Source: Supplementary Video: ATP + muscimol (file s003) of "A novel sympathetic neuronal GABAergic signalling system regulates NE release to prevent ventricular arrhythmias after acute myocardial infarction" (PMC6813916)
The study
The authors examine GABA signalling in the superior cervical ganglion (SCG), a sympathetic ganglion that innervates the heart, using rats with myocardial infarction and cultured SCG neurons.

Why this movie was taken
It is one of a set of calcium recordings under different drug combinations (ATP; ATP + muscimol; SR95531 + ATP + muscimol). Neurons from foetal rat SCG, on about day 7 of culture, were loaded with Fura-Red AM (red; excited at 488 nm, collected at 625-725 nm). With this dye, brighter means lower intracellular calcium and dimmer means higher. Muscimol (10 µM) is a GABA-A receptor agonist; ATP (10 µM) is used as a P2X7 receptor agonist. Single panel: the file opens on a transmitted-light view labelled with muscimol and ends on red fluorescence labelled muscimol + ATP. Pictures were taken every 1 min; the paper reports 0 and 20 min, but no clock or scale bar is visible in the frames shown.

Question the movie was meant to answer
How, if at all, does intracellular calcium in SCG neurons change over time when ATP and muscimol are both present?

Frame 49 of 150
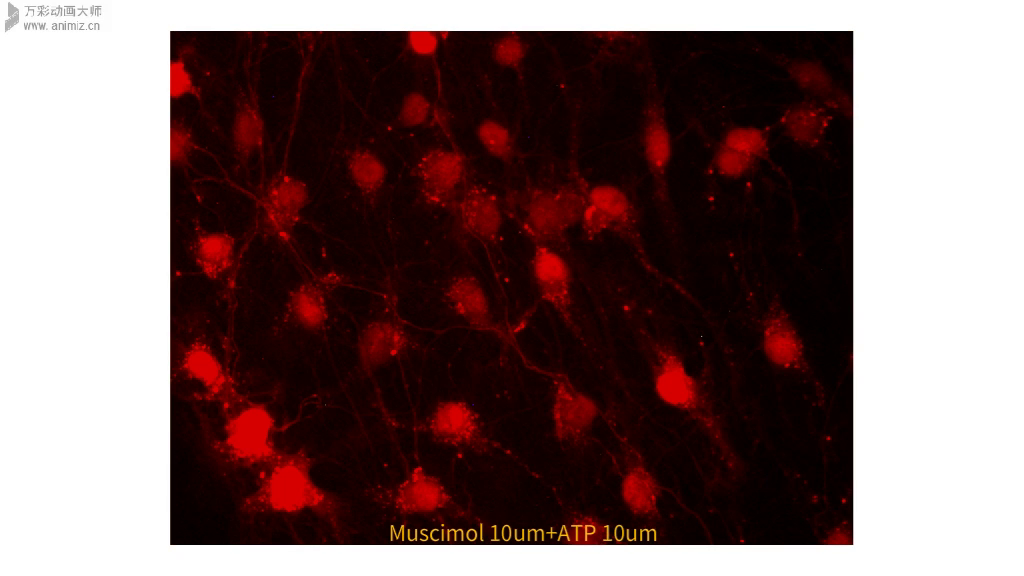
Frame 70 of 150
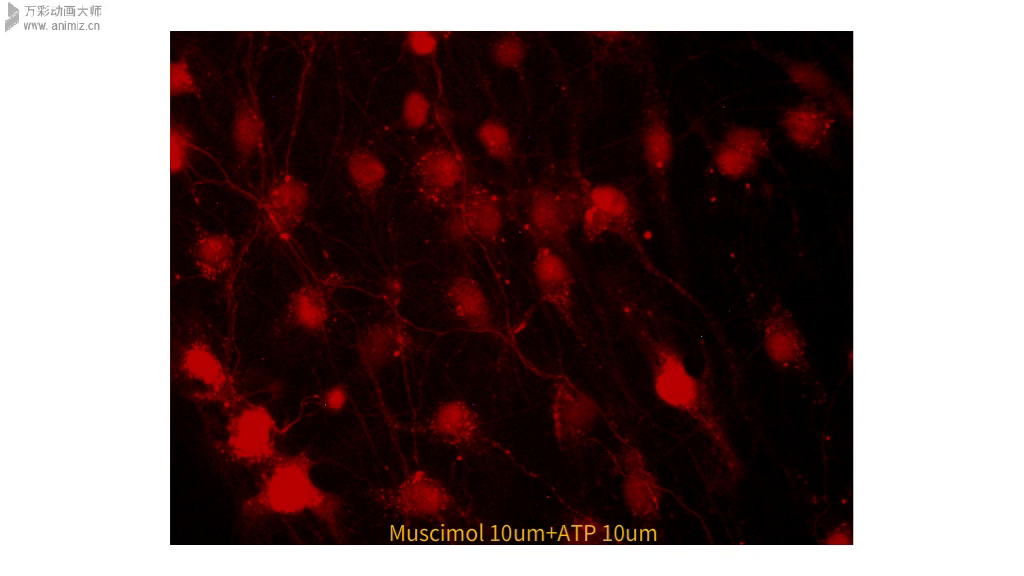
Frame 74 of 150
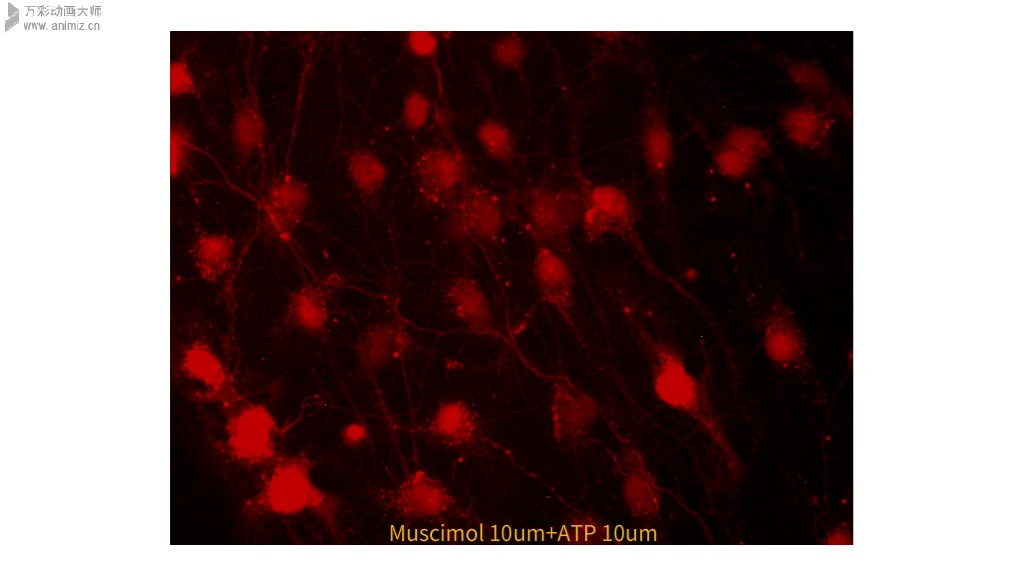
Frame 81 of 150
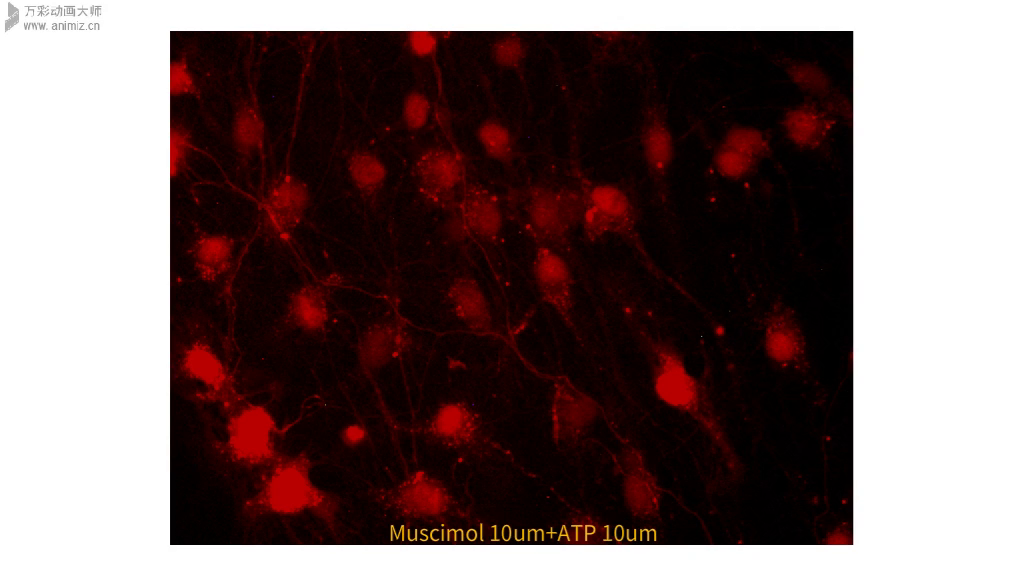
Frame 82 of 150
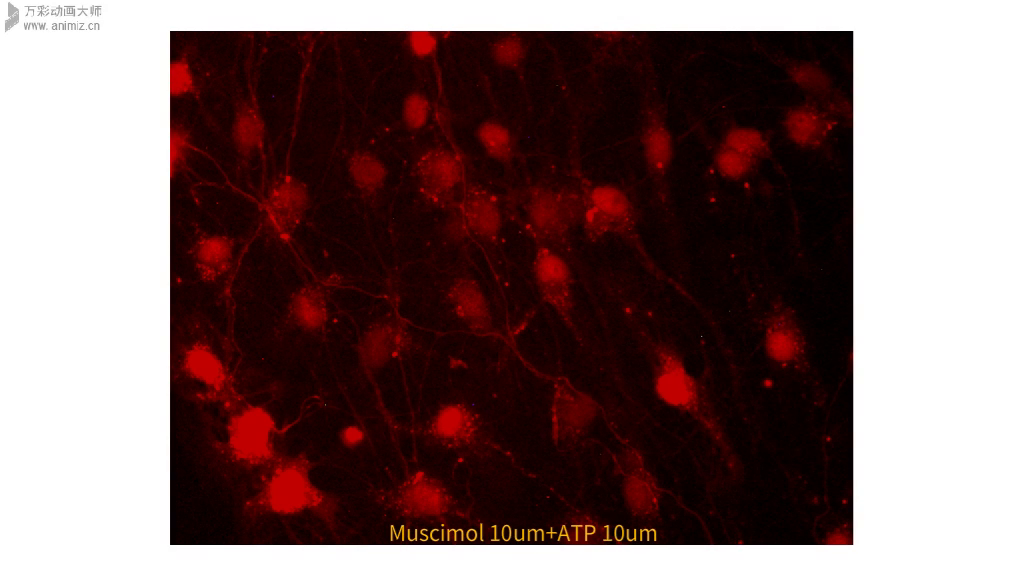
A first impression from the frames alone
One shared calcium rise that ends while ATP is still named. Seen: most somata lose diffuse Fura-Red signal between frames 55 and 59, stay low to about 68, and many are back near their starting level by 70-74. Dark spaces do not fall with them, and in the right-edge neuron the core dims while its puncta persist. Known: this dye dims when calcium rises, and P2X7 desensitises little in other cells and normally needs far more than 10 µM ATP. Inference: a self-limiting response fits P2Y receptors, a desensitising P2X receptor, ATP breakdown by ectonucleotidases or shunting by muscimol better than sustained P2X7 entry.

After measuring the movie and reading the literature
Some nerve cells dim briefly after ATP
After ATP joined a GABA-receptor drug on the screen labels, 19 of 22 measured nerve cell bodies dimmed for a few pictures and about half brightened again, but only five or six of the 22 dimmed more than a change of image brightness could explain, so a brief calcium rise is likely in some cells and unproven for the whole field.

Most neurons in this field do dim soon after ATP is added to muscimol, and about half brighten again. How much of that is calcium is less secure than the still frames suggest.

There is no vehicle recording, and the image scale itself moves during the event. The brightest pixels are flattened to a ceiling that falls and recovers with the neurons, and dividing by it removes the median dip. Brighter cells dip more, some puncta dim, and haze between cells jumps. Part of the field-wide change may therefore be display, exposure or focus.

What is seen: the film is a slide show. Two fluorescence pictures after the second brightfield view are unchanged. In the third, the median of 22 soma cores drops to 0.80, then 0.77, 0.82 and 0.89; 19 of 22 fall below 0.85, and 11 of 22 return to at least 0.90. Troughs come in different pictures in different cells. The right-edge neuron halves and climbs back to 0.82, with its puncta changing less. The lower-right soma falls to 0.55 and does not recover by frame 99.

To separate cells from image scaling I asked which neurons depart from any monotone brightness remapping. Five of 22 at frame 63 and six at frame 68 are more than 15% too dim, against none or one in control steps, while three are too bright. Thirty of 192 cell pairs swap brightness order, against seven of 197 in control. Some cell-specific change is real. Of the five at frame 63, one clearly recovers, two partly, two not, so a self-limiting response rests on few secure cells. Fura-Red dims as calcium rises, so I put a real rise in some neurons at 65%, and in most of the field at 45%.

ATP alone gives a partial rebound in 12 of 12 cells on a single baseline picture, with its own scaling changes; the SR95531 movie, 8 cells, shows only steady decline from before ATP. Recovery cannot be credited to muscimol.

Mechanism is untested. In osteoblasts low ATP gives brief P2Y2-type responses and P2X7 acts near millimolar ATP, which makes P2X7 alone doubtful at 10 µM, but P2Y, P2X, ATP breakdown and shunting cannot be told apart here.

The paper shows 0 and 20 minutes and one endpoint bar, and says muscimol blocked the rise. Transient ATP responses are well known. What is left as new is modest: this movie contains an early, uneven event that the endpoint misses.

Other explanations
1) Display rescaling or exposure: explains the moving ceiling and the brightness dependence, possibly much of the median dip; cannot explain rank swaps or 5-6/22 outliers. As the whole account 10%; as a contributor about 60%. The ceiling's near-constant area suggests a percentile clamp that follows real brightness (inference).
2) Focus shift or disturbance on adding solution: for it, haze jump, puncta loss, structure correlation 0.97 to 0.86, drifting bodies, and cells that rise as well as fall after remapping. Against: the sharpness index changes little (0.24, 0.24, 0.23, 0.22 at f56-68, 0.20 at f72) and there is no significant position trend of the dip (x p 0.11, y p 0.44). About 20%.
3) Synchronous spontaneous activity: 6/22 cells dip at f19 without ATP, for one picture only; about 5%.
4) Bleaching: explains the slow decline, not recovery.
Mechanisms (P2Y, desensitising P2X, ectonucleotidase, muscimol shunt, P2X7): not separable. Muscimol is not shown to end the response, since ATP alone also rebounds partly.

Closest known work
Nearest opened: PMC6813916, same cells, drugs and movie, endpoints only; left as new is the within-movie time course. Nearest for mechanism, opened in passages: PMC8248741, osteoblasts, transient P2Y2-type calcium responses at low ATP (EC50 about 1 µM) with P2X7 dominating near millimolar; differs in cell, Fura-2 dye and knockouts, and models P2X7 desensitisation, so 'P2X7 desensitises little' is not a safe premise. PMC6999876 (opened in passages): spontaneous cholinergic activity in cultured sympathetic neurons; no ATP or muscimol test found. PMC9845055 (opened in passages): P2X7 in diabetic SCG, no calcium time course found. Abstracts only: PMC10814008 (P2X7 needs millimolar ATP for full activation in humans), PMC5601250 (astrocyte ATP signals through P2Y). Open-PMC searches by title and abstract returned no SCG ATP+muscimol time course; that does not show none exists.

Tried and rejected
Whole-field brightness: dominated by offset shifts. Neurites and puncta chosen on one picture: selection bias; replaced by symmetric choice. Haze as control: unstable. Ceiling normalisation: kept as worst case, since the ceiling may itself track real brightness. Monotone remapping test added for this version: it cut the secure number of dimming cells from 19 to 5-6 of 22. Round bodies as shed blebs: they drift and one settles; origin not determined. Earlier count of events before and after ATP was miscounted in steps and is replaced by the a check count. A check returned nothing and was repeated.

